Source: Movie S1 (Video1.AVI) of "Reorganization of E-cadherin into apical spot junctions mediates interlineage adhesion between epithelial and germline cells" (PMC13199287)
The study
The authors use the Drosophila ovary to study contact between a somatic epithelium, the follicle cells, and the germline cells beneath it, and test what E-cadherin does there in late oogenesis. In an egg chamber, anterior follicle cells cover the nurse cells and other follicle cells cover the oocyte. Nurse cell dumping is the stage when nurse cells pass their cytoplasm to the oocyte.

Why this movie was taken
It is the control, to be compared with E-cadherin knockdown in follicle cells. TJ-GAL4 drives CD8::Tomato, a membrane marker, and GFP in follicle cells; GFP is not shown. Left: brightfield. Right: CD8::Tomato in grey (label cd8tom). Egg chambers were dissected, chosen at stage 10B and filmed live in culture medium on an Axio Observer 7. Time 0 is the visible onset of dumping; the printed clock runs from 0 to 119 min over 120 frames, so about 1 min per frame. Scale bar 100 µm. Parts of neighbouring egg chambers are also in view.

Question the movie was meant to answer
How do the nurse cells, and the follicle cells in contact with them, behave during dumping in a control egg chamber?

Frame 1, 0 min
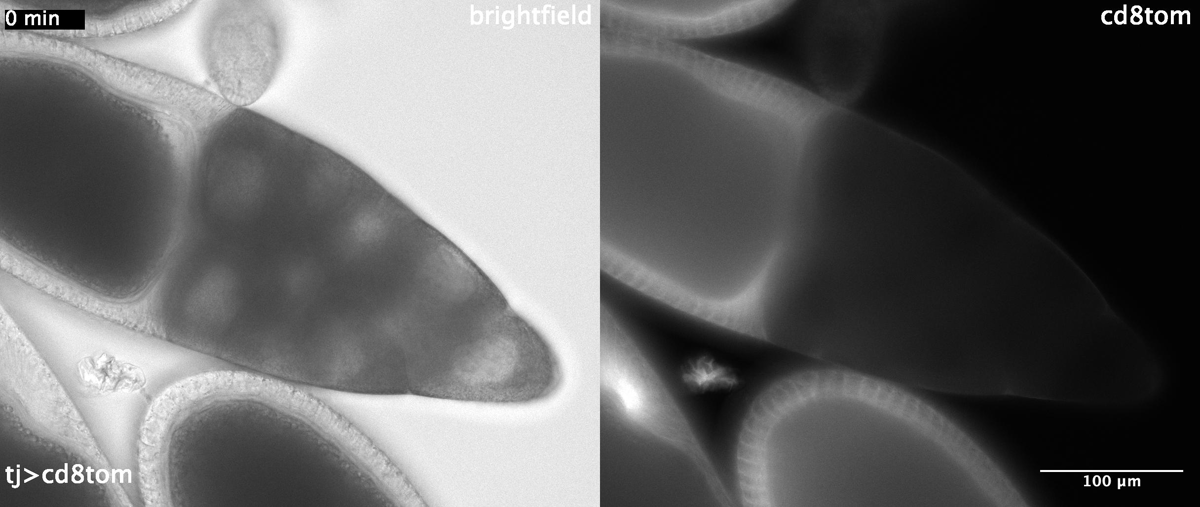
This egg chamber is one germline cyst wrapped in a somatic epithelium. The cyst normally has 15 nurse cells and one oocyte, joined by ring canals left from incomplete divisions. Nurse cells make RNA, protein and organelles for the oocyte. In dumping, known from other work, they push most of their cytoplasm through the ring canals, first down pressure differences and later with actomyosin contractions, while actin cables keep the nuclei from plugging the canals. The stretched follicle cells around them must keep covering a shrinking germline, so this control asks how the two tissues behave together when E-cadherin is normal.

At onset the nurse cells still look full. They fill the anterior cone, their large polyploid nuclei showing as pale discs in dense cytoplasm, and their surface is taut except for shallow notches near the anterior tip, probably where neighbouring nurse cells meet. The yolk-dark oocyte lies posterior, partly out of view. CD8::Tomato marks a tall columnar epithelium around it and follicle cells at the nurse cell–oocyte boundary, probably the centripetal cells closing over the oocyte's anterior face. Over the nurse cells the marker is only a faint thin rim, as expected for squamous stretched cells, and shows no gap from the germline at this resolution. The glow within the oocyte is probably out-of-focus epithelium plus yolk autofluorescence.

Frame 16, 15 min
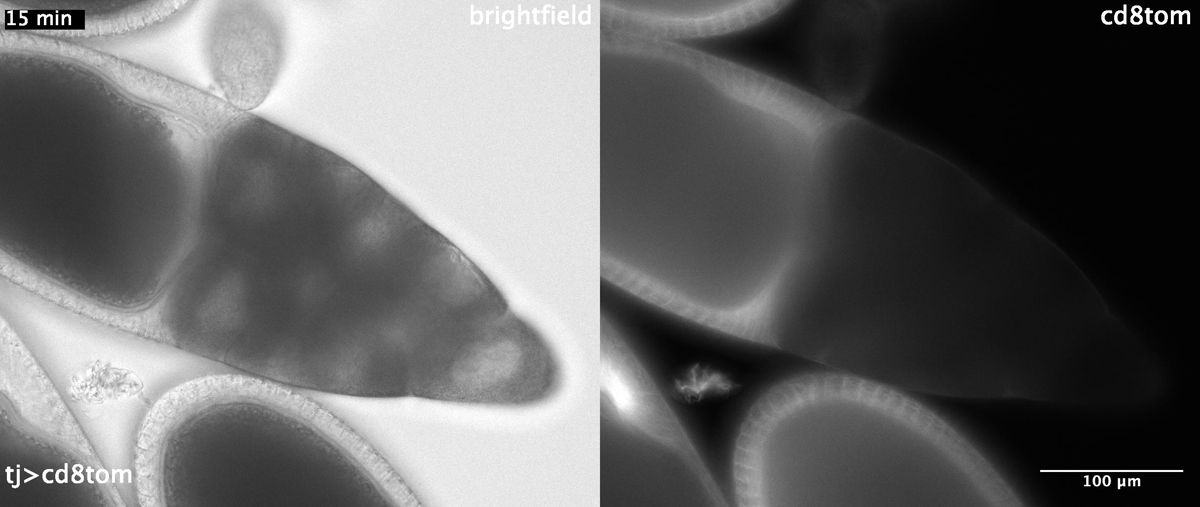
Dumping has begun slowly: the nurse cells are passing a little cytoplasm to the oocyte, which is swelling toward them. The oocyte's anterior face has advanced roughly 10 µm and bulges more, with the follicle cells at the boundary carried along, while the anterior tip of the chamber stays put. The shift is gradual, clearest in the last few minutes, and the nurse cells still hold most of their volume. This fits the early phase known from other work, in which pressure differences drive flow before strong actomyosin contractions, though no flow is resolved here.

The notch behind the anteriormost nurse cell has deepened and that cell bulges beyond it, probably because neighbouring cells are losing turgor or tightening their cortex unequally. Several nuclei look less distinct, perhaps from shifting out of focus as the cells deform. The faint CD8::Tomato rim still follows the germline into the notch, so the stretched cells appear to be keeping contact so far.

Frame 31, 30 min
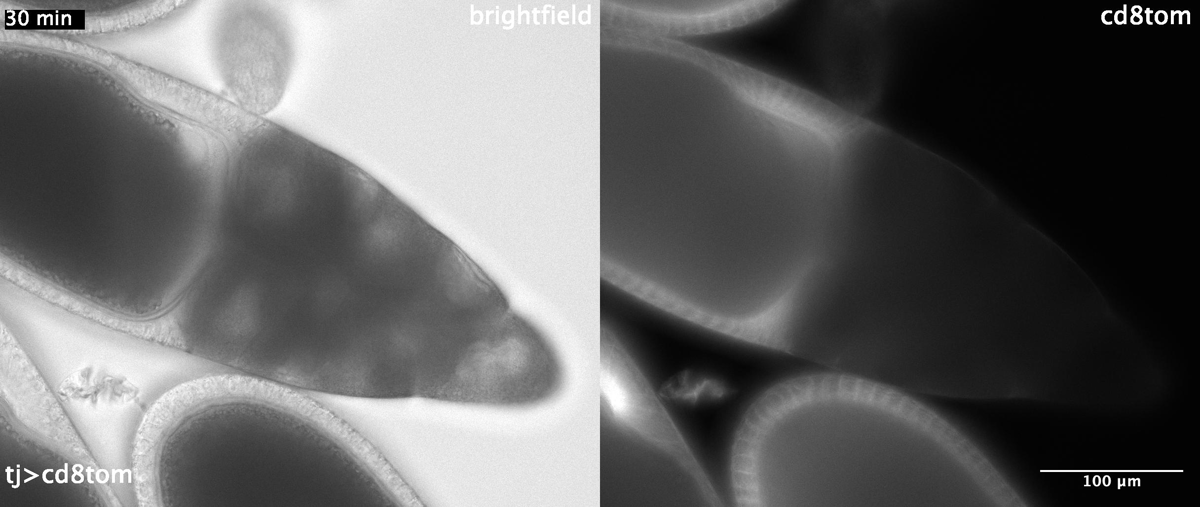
The nurse cells are still emptying slowly and steadily into the oocyte. The oocyte's anterior face advances another 12–15 µm or so without a jump, about the earlier pace, and the nurse cell compartment shortens from its posterior end while the anterior tip stays put. No abrupt collapse or contraction wave appears, so this still fits the pressure-driven phase better than strong actomyosin contraction, though the movie measures neither.

Just inside the oocyte's upper anterior corner, a yolk-poor region has become larger and clearer. It may be incoming cytoplasm not yet mixed with yolk, or the oocyte nucleus, which normally sits at the dorsal-anterior corner.

The presumed centripetal cells stay pressed between oocyte and nurse cells and travel with the boundary. The anterior notch has changed little, and the faint CD8::Tomato rim follows the nurse cells without a visible gap, so the stretched cells seem to be accommodating the shortening germline so far.

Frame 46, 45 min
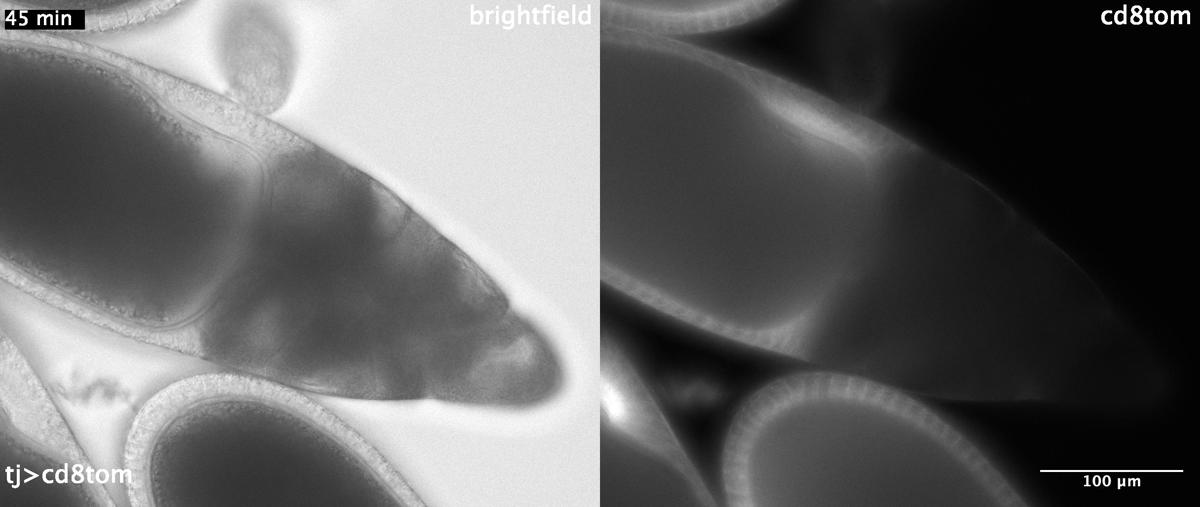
The nurse cells are now emptying faster. The oocyte's anterior face advances about 25 µm, roughly twice the previous interval, shortening the nurse cell compartment by around a tenth. The advance is spread across the interval without a jump, so transport has probably strengthened as resistance fell or nurse cell contractility rose; the movie cannot separate these.

Nurse cells beside the oocyte are carried anteriorly with the boundary, one pale nucleus moving with it, while the tip and its notch hold position. The germline is therefore being compacted from its posterior end. A pale region, probably a nucleus, and a cell border become clearer against the dorsal-side flank, perhaps as cytoplasm around them thins or they shift into focus.

The stretched cells make their first visible inward move here. By about 40–45 min the faint CD8::Tomato rim sends short spurs inward, one where that dorsal cell border meets the surface and one on the ventral flank about 10 µm deep. They are probably follicle cell membrane entering the clefts between deflating nurse cells, though a fold of the rim could look the same. Elsewhere the rim still shows no gap.

The oocyte's yolk-poor corner broadens and becomes more diffuse, weakly favouring incoming cytoplasm over the oocyte nucleus alone. The columnar and presumed centripetal cells advance with the oocyte.

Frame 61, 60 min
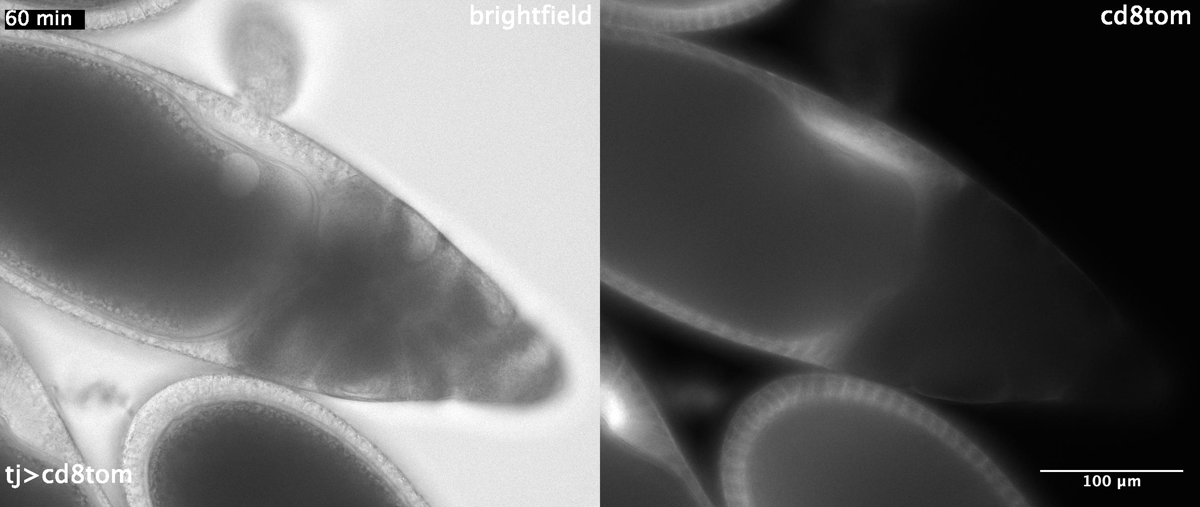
Dumping reaches its fastest pace: the oocyte's anterior face advances about 30 µm, against roughly 25 µm before, holding near 2 µm/min, and the nurse cell compartment loses about an eighth of its length while its tip barely moves. The advance is continuous, so transport is sustained without one sudden squeeze. Dense streaks, indentations and the first pale seams now cross the nurse cells, probably folds and borders crowding as the cells deflate; contractility may contribute but is not measured.

The stretched cells are extending deeper between the nurse cells. On the ventral flank the CD8::Tomato spur lengthens into a thin line reaching about 20 µm into the cluster by 60 min and moves forward with the nurse cells it separates; a second faint line begins to outline the anteriormost cell. Growth from the rim inward is what invading follicle cell membrane would produce, although widefield cannot exclude folds. The outer rim still shows no visible gap, consistent with maintained contact.

A round, sharply bounded body comes into view in the oocyte's dorsal-anterior corner, probably the oocyte nucleus shifting into focus. It lies beside the diffuse yolk-poor zone at the anterior face, so that zone is not simply the nucleus and is more likely incoming cytoplasm. CD8::Tomato-positive follicle cells reach further forward along the dorsal flank and more clearly line the oocyte's anterior face, travelling with it.

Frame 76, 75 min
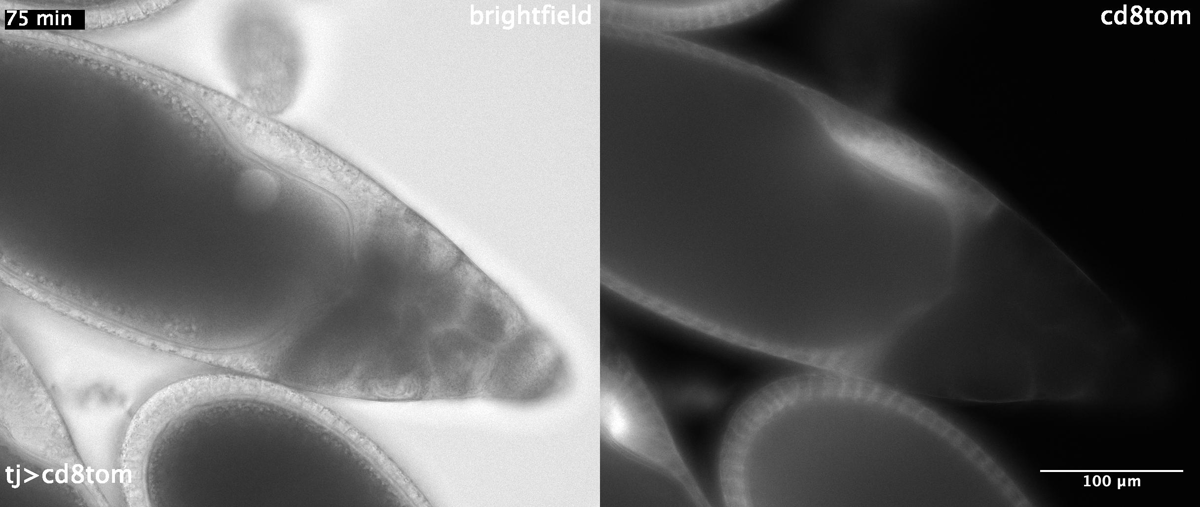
The nurse cells keep emptying quickly, but transport is no longer accelerating: the oocyte's anterior face advances another 25–30 µm, slightly less than before, and the nurse cell compartment loses about a seventh of its length. The tip still hardly moves.

The main change is inside the nurse cell cluster. From about 65 min, pale seams sharpen between the anterior nurse cells and outline separate, rounded dark cells where there had been a dense mass. The CD8::Tomato lines that entered from the ventral rim lengthen along these seams, and others appear near the dorsal notch and around the anteriormost cell; by 75 min they join into partial outlines of single cells. Because the marker is driven in follicle cells, stretched cells are probably extending between the shrinking nurse cells, as they are known to do while dumping continues (PMC8228772); folds or overlying membrane in this widefield view could look similar. Such wrapping would maintain contact as each nurse cell deflates, so some of the streaks seen at 60 min were probably early seams.

The probable oocyte nucleus travels forward with its corner, while the presumed centripetal cells stay along the advancing oocyte face.

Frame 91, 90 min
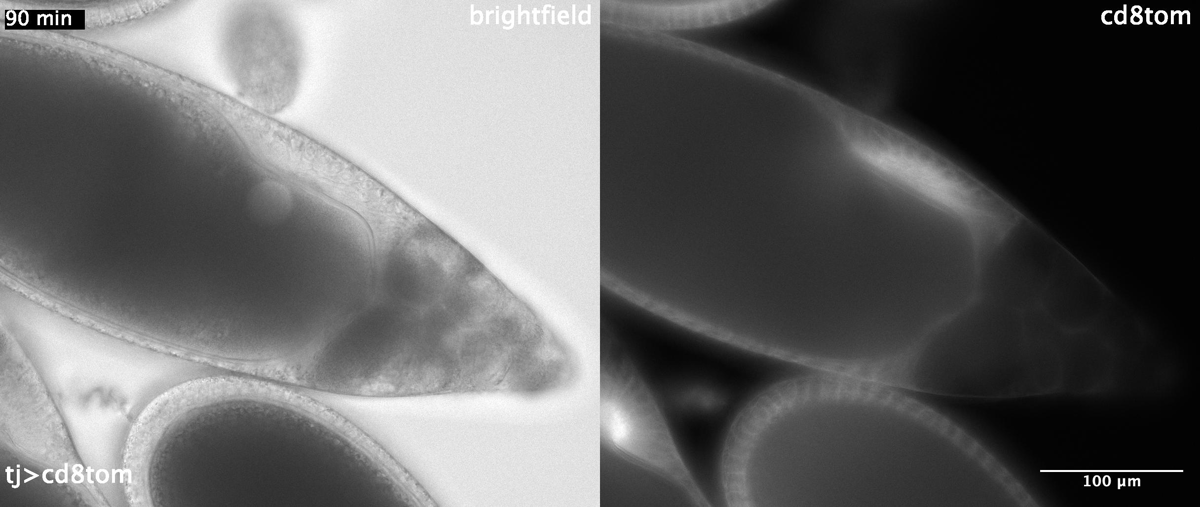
The nurse cells are still dumping, but more slowly: the oocyte's anterior face advances about 15–20 µm, down from 25–30, probably because less cytoplasm is left or drive is weakening. The compartment shortens by about a tenth. The tip moves only a few micrometres, mostly dorsally, and its ventral notch smooths out as the separate bulge merges into a tapered cone.

Individualization of the nurse cells now spreads toward the oocyte. By about 82 min, a rounded dense cell stands apart beside the oocyte's face, next to a larger dense ventral one, while pale zones widen around the anterior cells. The largest dense masses persist near the oocyte, consistent with other work in which smaller, more distant nurse cells empty first, though thickness also affects darkness.

CD8::Tomato lines now close into loops around several anterior nurse cells and reach the large ventral cell beside the oocyte. They coincide broadly with the pale seams, strengthening the case that stretched cells extend between deflating nurse cells, although overlying membrane remains possible. The thin rim still shows no obvious gap, and the presumed centripetal cells keep lining the advancing oocyte.

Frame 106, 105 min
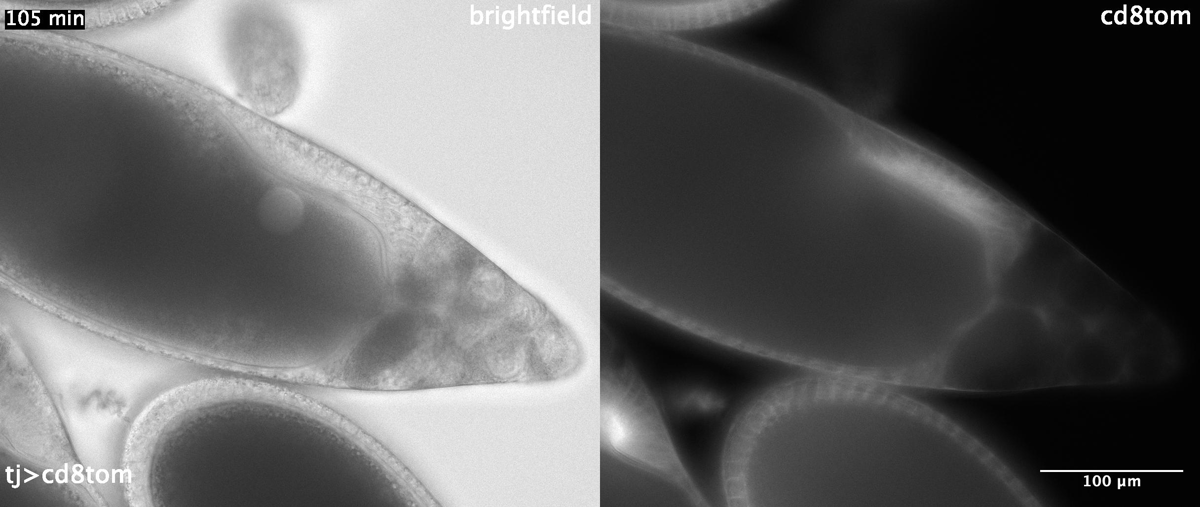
The nurse cells are nearly spent: the oocyte's anterior face advances only about 10–13 µm, down from 15–20, and the compartment shortens a little further. The anterior tip does not lengthen along the chamber but swings dorsally by about 10 µm as the cone thins. Emptying now shows mainly as loss of dense cytoplasm. From about 98 min, round, pale, sharply rimmed bodies emerge in the anterior nurse cells, probably polyploid nuclei left behind in thin cytoplasm. They shift over minutes, so the remnants are still rearranging or moving through focus. Next to the oocyte, the dorsal dense cell fades and the dense ventral patch shrinks, supporting the idea that the nurse cells nearest the oocyte empty last.

CD8::Tomato now draws a clear dome on the ventral side beside the oocyte and brightens where several borders meet. The dome encloses paler material as well as the dense patch, so it holds one partly emptied cell or several remnants. Further forward, one rimmed body lies inside a closed loop. Because these lines follow individual cells as they change shape, extension of stretched cells between nurse cells becomes more likely. The outer rim shows no obvious gap, and CD8::Tomato-positive follicle cells reach further anteriorly along the dorsal flank, beside the oocyte's advancing corner.

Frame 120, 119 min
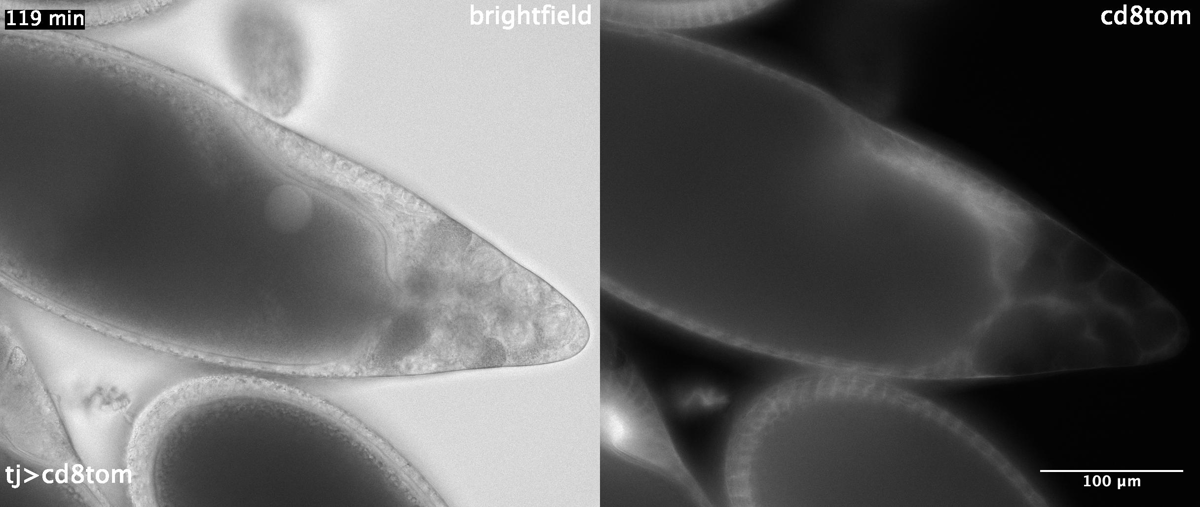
Bulk dumping is almost over. The oocyte's anterior face gains only about 5 µm, and the remaining dense cytoplasm still thins, with the dark ventral patch beside the oocyte shrinking further. The emptied anterior cone changes shape more than length: its tip swings dorsally by about 15–18 µm and its ventral side draws in by about 10 µm, while the tip comes into sharper focus, so some of this may be passive tilting.

CD8::Tomato now draws a near-continuous mesh of rounded compartments, with arcs under the dorsal flank sharpening from about 114 min. Around the anterior remnants the loops are about 30–35 µm across and several closely enclose one round, rimmed body. That body is about the size of a nurse cell nucleus at onset, so each loop probably holds one nurse cell reduced to little more than nucleus and membrane, as described for wrapped nurse cells at the end of dumping (PMC8228772). This further supports stretched cells wrapping individual nurse cells, though widefield cannot prove it. The remnants keep rearranging or shifting focus within minutes, and a small dense profile appears at the ventral edge in the last minutes.

The outer rim shows no obvious gap. In this control, the germline empties while follicle cells apparently stay in contact; removal of the remnants is not seen.

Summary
Nurse cells feed their sister oocyte through ring canals, and in dumping they pass it most of their cytoplasm while follicle cells keep the cyst enclosed. Here the oocyte's anterior face advanced roughly 140–150 µm in 119 min. Transfer was slow to 30 min, fastest at about 40–65 min when the face moved near 2 µm/min, then faded to about 5 µm in the last 14 min. This fits the pressure-then-contraction sequence known from other work, though neither force was measured.

The nurse cells first compacted as one dense mass, their notched surface followed by a faint CD8::Tomato rim. By about 40–45 min short CD8::Tomato spurs entered the cluster from the rim, and by 60 min one reached about 20 µm deep. From about 65 min, pale seams separated the nurse cells into rounded units and the CD8::Tomato lines lengthened along them, closing into loops from about 80 min. By 119 min they formed a near-continuous mesh around emptied compartments, several holding one probable nucleus. Dense cytoplasm lasted longest beside the oocyte. Presumed centripetal cells travelled with the oocyte's anterior face. Nurse cell removal was not seen.

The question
The movie answers much of it. It shows clearly that control nurse cells empty almost completely, gradually and without one abrupt collapse (0, 30, 60, 90 and 119 min). The follicle cell response is less direct but consistent: the outer rim shows no obvious gap throughout, and CD8::Tomato lines grow inward from it, starting by about 45 min and clearest at 90 and 119 min. Because the marker is driven in follicle cells, stretched cells probably extend between and wrap individual nurse cells, as they are known to do during dumping (PMC8228772). In the companion E-cadherin knockdown movie, CD8::Tomato stays in wedges at the germline surface and no internal mesh forms by 199 min, which argues against simple overlying membrane and suggests that wrapping needs follicle cell E-cadherin. That is one chamber each, and widefield imaging cannot prove membrane adhesion.

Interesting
1. Wrapping seems to start during transfer and finish after most of it. The first spurs are visible by about one third of the oocyte's advance, but closed loops only after about three quarters. Wrapping may therefore follow deflation into opening clefts rather than drive early transfer. Moderately sure, since dense cytoplasm could hide earlier membrane. Confocal or light-sheet imaging with a germline membrane marker, in normal and dumping-defective chambers, would test the order.

2. The ventral epithelium over the oocyte thins from about 15 to 6 µm, starting in the first 30 min, while the neighbouring chamber's stays tall. The thinning is clear, the cause is not measured here. In other work follicle cells flatten at this stage, and their spreading is largely lost when dumping is blocked although their ruffling continues (PMC11001887), so both the swelling oocyte and the cells' own programme probably contribute. Tracking cell height in 3D in dumping-blocked chambers would weigh the two.

3. After 75 min the anterior tip swings dorsally by about 30 µm with almost no gain in length along the chamber, while its ventral notch smooths and its nurse cells empty. The cone may be pulled into a taper by follicle cells, basement membrane or muscle sheath as turgor falls, or the loosened chamber may simply tilt, since the tip also changes focus. The movement is clear, the cause a guess. Local laser cuts, collagenase and a 3D recording could test it.

